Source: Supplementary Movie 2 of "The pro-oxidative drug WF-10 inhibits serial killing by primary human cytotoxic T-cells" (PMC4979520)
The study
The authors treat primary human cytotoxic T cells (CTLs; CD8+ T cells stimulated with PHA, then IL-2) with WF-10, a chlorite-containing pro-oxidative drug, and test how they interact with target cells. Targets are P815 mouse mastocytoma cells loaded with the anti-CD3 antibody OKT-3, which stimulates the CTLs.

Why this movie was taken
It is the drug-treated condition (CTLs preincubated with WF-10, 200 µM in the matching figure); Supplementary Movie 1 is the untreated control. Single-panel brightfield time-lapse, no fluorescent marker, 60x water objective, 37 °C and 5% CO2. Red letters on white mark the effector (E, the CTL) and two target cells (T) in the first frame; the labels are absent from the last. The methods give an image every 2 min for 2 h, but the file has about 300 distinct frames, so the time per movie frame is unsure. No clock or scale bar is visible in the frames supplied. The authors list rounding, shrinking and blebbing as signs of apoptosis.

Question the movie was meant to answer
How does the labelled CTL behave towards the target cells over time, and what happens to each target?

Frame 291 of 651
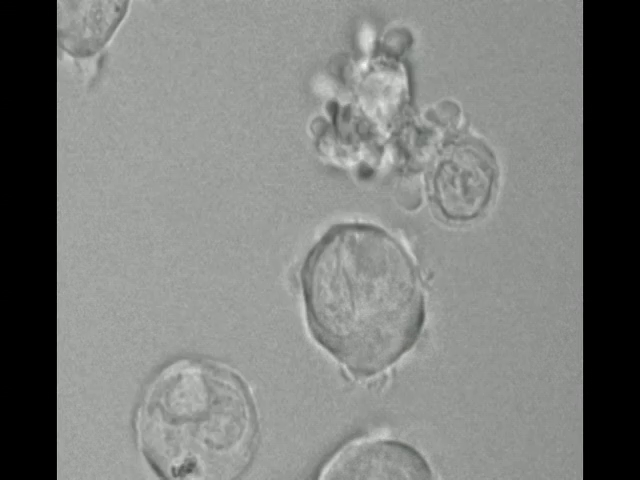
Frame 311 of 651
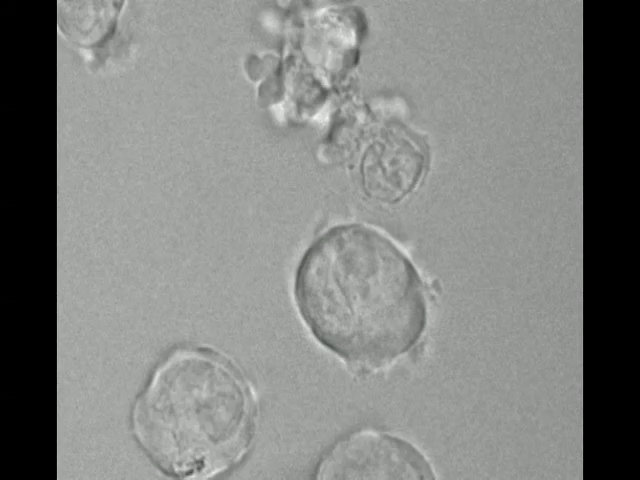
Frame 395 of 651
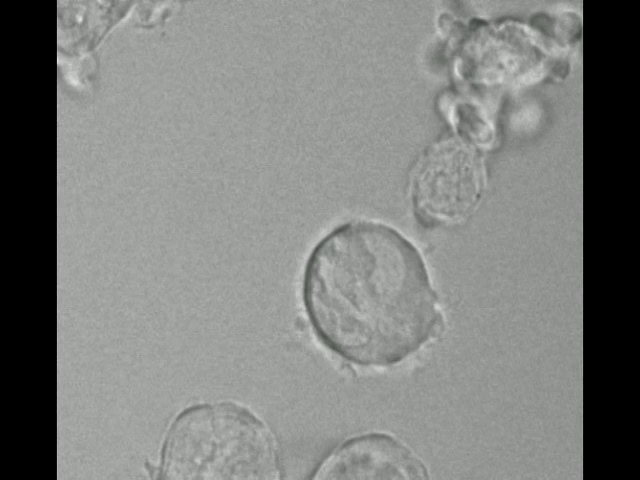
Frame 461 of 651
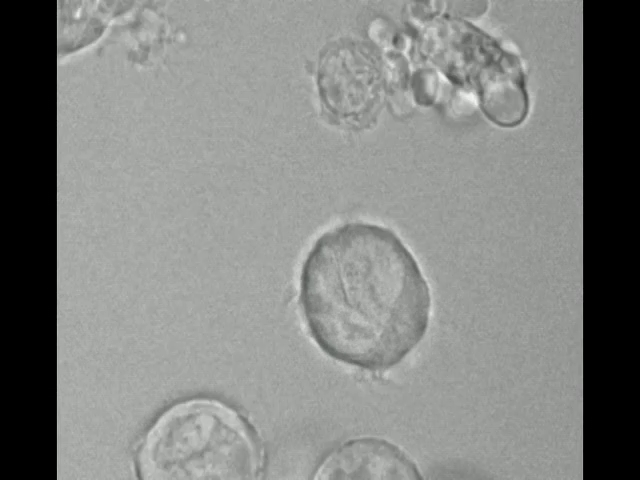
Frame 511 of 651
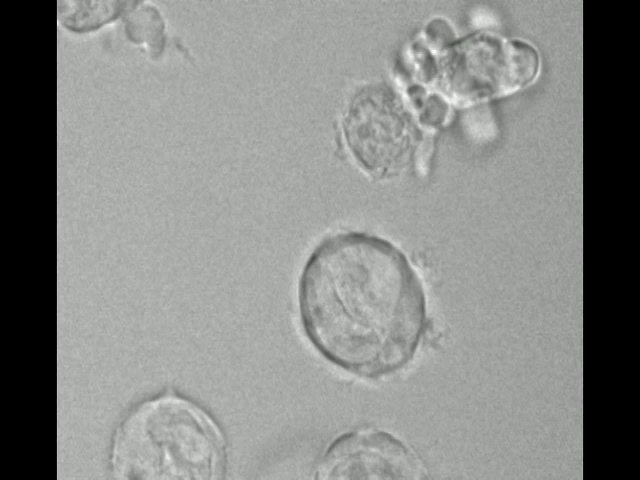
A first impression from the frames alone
The link changes from a broad cell contact to a crown of corpse vesicles sitting on one pole of the CTL. Seen: at frames 353-372 several round vesicles lie around one pole of the CTL, joined to the main corpse body only by a narrow neck, and a vesicle cluster still bridges the cells at frames 391-461. At frame 1 the CTL lay directly against the target. Inference: the CTL may be gripping apoptotic bleb membrane, so the tether could be adhesion to exposed lipids or retained OKT-3-bearing membrane and not an organised synapse. If OKT-3 remains on these vesicles they could keep triggering CD3 after the target is dead. Overlap in depth could exaggerate how narrow the neck is.

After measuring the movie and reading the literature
Killer cell touches its corpse through bubble-like blebs
In one drug-treated killer cell, bubbles from the killed cell lie between killer and corpse in 14 of 14 images of the stated window and the link narrows somewhat, but bubbles were there earlier, the narrowing partly reverses, and one untreated pair has an even narrower link.

Three tests the claim needs cannot be run: a z-stack for true contact width, staining for OKT-3, CD18 and annexin V at the contact, and blocking or cutting the link. What follows is one treated pair and one untreated pair in single-plane brightfield.

The bleb contact is real. Target blebs lie at one pole of the CTL in 14 of 14 distinct images between frames 335 and 465. A discrete neck is clear in only 3 of 14. The file shows a new image only every ten frames.

The change in width is modest. Waist relative to CTL width is 0.84 in the window, 1.00 at frames 5-145, 1.05 at 195-325 and 0.92 at 485-645; 9 of 14 window images fall below 0.85 against 2 of 8 early ones. That supports the reader. Against a lasting switch, the ratio does not differ from later frames (p=0.14, images not independent), the smallest waist in pixels is earlier, at 165-175, frame 105 already pinches, and blebs border the contact from 195-305. Spacing rises from 99 to 140 px and then to a median of 115 px, an incomplete recovery. The corpse is clipped in part of the window and the waist includes side blebs.

The control argues against a drug-specific structure. Measured by the same code, its early ratio is 0.65 in 12 images, though that bridge may include CTL protrusion. Later, the cell the authors label E touches target 2 with vesicles beside it. That cell was out of focus for a time and may be two overlapping cells, so this is weaker evidence than it looks.

The simplest account is that the target fragments beneath an attached CTL. Passive origin and stretching force are inference. Why treated CTLs stay is the paper's subject: couples persist at 75 min, LFA-1 stays concentrated, and the WF-10 increases are absent after L-plastin knockdown. Those are other, fixed cells. OKT-3 on blebs is plausible but untested, and control targets carried OKT-3 too. A hidden broad contact remains possible at about 35%.

Fig 3b prints this couple with blebs at the contact, without comment. The nearest other opened paper shows an NK cell retained on a dead opsonised target. What remains new is a description of one contact, not a mechanism.

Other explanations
These are not mutually exclusive.

1. OKT-3 on bleb membrane keeps engaging CD3. Needs labelled OKT-3 and a CD3 signal readout: cannot be run. For: targets were loaded with OKT-3. Against: control targets were too, so it does not by itself explain WF-10 retention. About 25% as a contributor.

2. LFA-1-rich synapse (authors). Needs CD18 imaging at this interface: cannot be run. For: strong LFA-1 enrichment persists at 75 min with WF-10 (Fig 4c); the WF-10 increases in couples and synaptic LFA-1 are absent after L-plastin knockdown (Fig 6c, d). Against: population data on fixed couples, which do not show what the CTL grips. About 60% as main adhesive. An LFA-1 synapse could sit on blebs, so 'not an organised synapse' does not follow.

3. Phosphatidylserine adhesion. Needs annexin V block: cannot be run. Annexin V binding is the paper's death readout, but nothing links it to holding. About 10%.

4. Projection hides a broader contact. Needs a z-stack: cannot be run. For: several bridge blebs are out of focus. My earlier counter-argument from rotation is withdrawn: rotation in the image plane does not reveal depth. About 35% that the neck at 355-375 is substantially exaggerated.

5. Vesicles come from the CTL. By eye they match corpse blebs; not measured. Under 5%.

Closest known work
Nearest opened: PMC4979520 (source): the same couple, retention attributed to LFA-1/L-plastin; bleb contact printed in Fig 3b but not described. What is left as new is only the description that the contact lies across blebs, from 1 treated pair, with no mechanism.

PMC6122987 (opened in part): an NK cell stayed on a killed rituximab-opsonised target to the end of imaging with TAPI-0, which blocks CD16 shedding. Same: killer held on a corpse. Different: NK/CD16; no bleb contact in the passages read.

PMC5059872 (opened in part): WF10 commentary, same detachment model; no bleb contact in the passages read.

PMC7480589 (opened in part): 40-50% of CD8+ T cells carried vesicles in LCMV infection; authors favour APC exosomes over apoptotic bodies. Different: free vesicles, not a tether.

PMC9299089 (opened in part): NKG7 loss delays CD8 detachment; a different cause.

PMC7614748 (not opened, abstract): TCR ectocytosis and disengagement.

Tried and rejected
A lasting, one-way narrowing: not supported, though a modest narrowing in the window is real (9/14 below 0.85 against 2/8 early). WF-10 specificity: not supported, control ratio 0.65 against 0.84 with identical code; my first comparison used different windows and was repeated. 'Bleb contact prevents a second contact': weakened, not rejected. In 20 sampled control images (415-805) vesicles lie beside the cell near target 2, but it was out of focus around 245-425, looks two-lobed at 435-635 so may be two overlapping cells, and some vesicles may only overlap it. The earlier rotation argument against projection is withdrawn. A check's waist mixed in CTL and corpse edges and was replaced. Literature searches gave no direct match in titles and abstracts. Not possible: z-depth, molecular or perturbation tests.

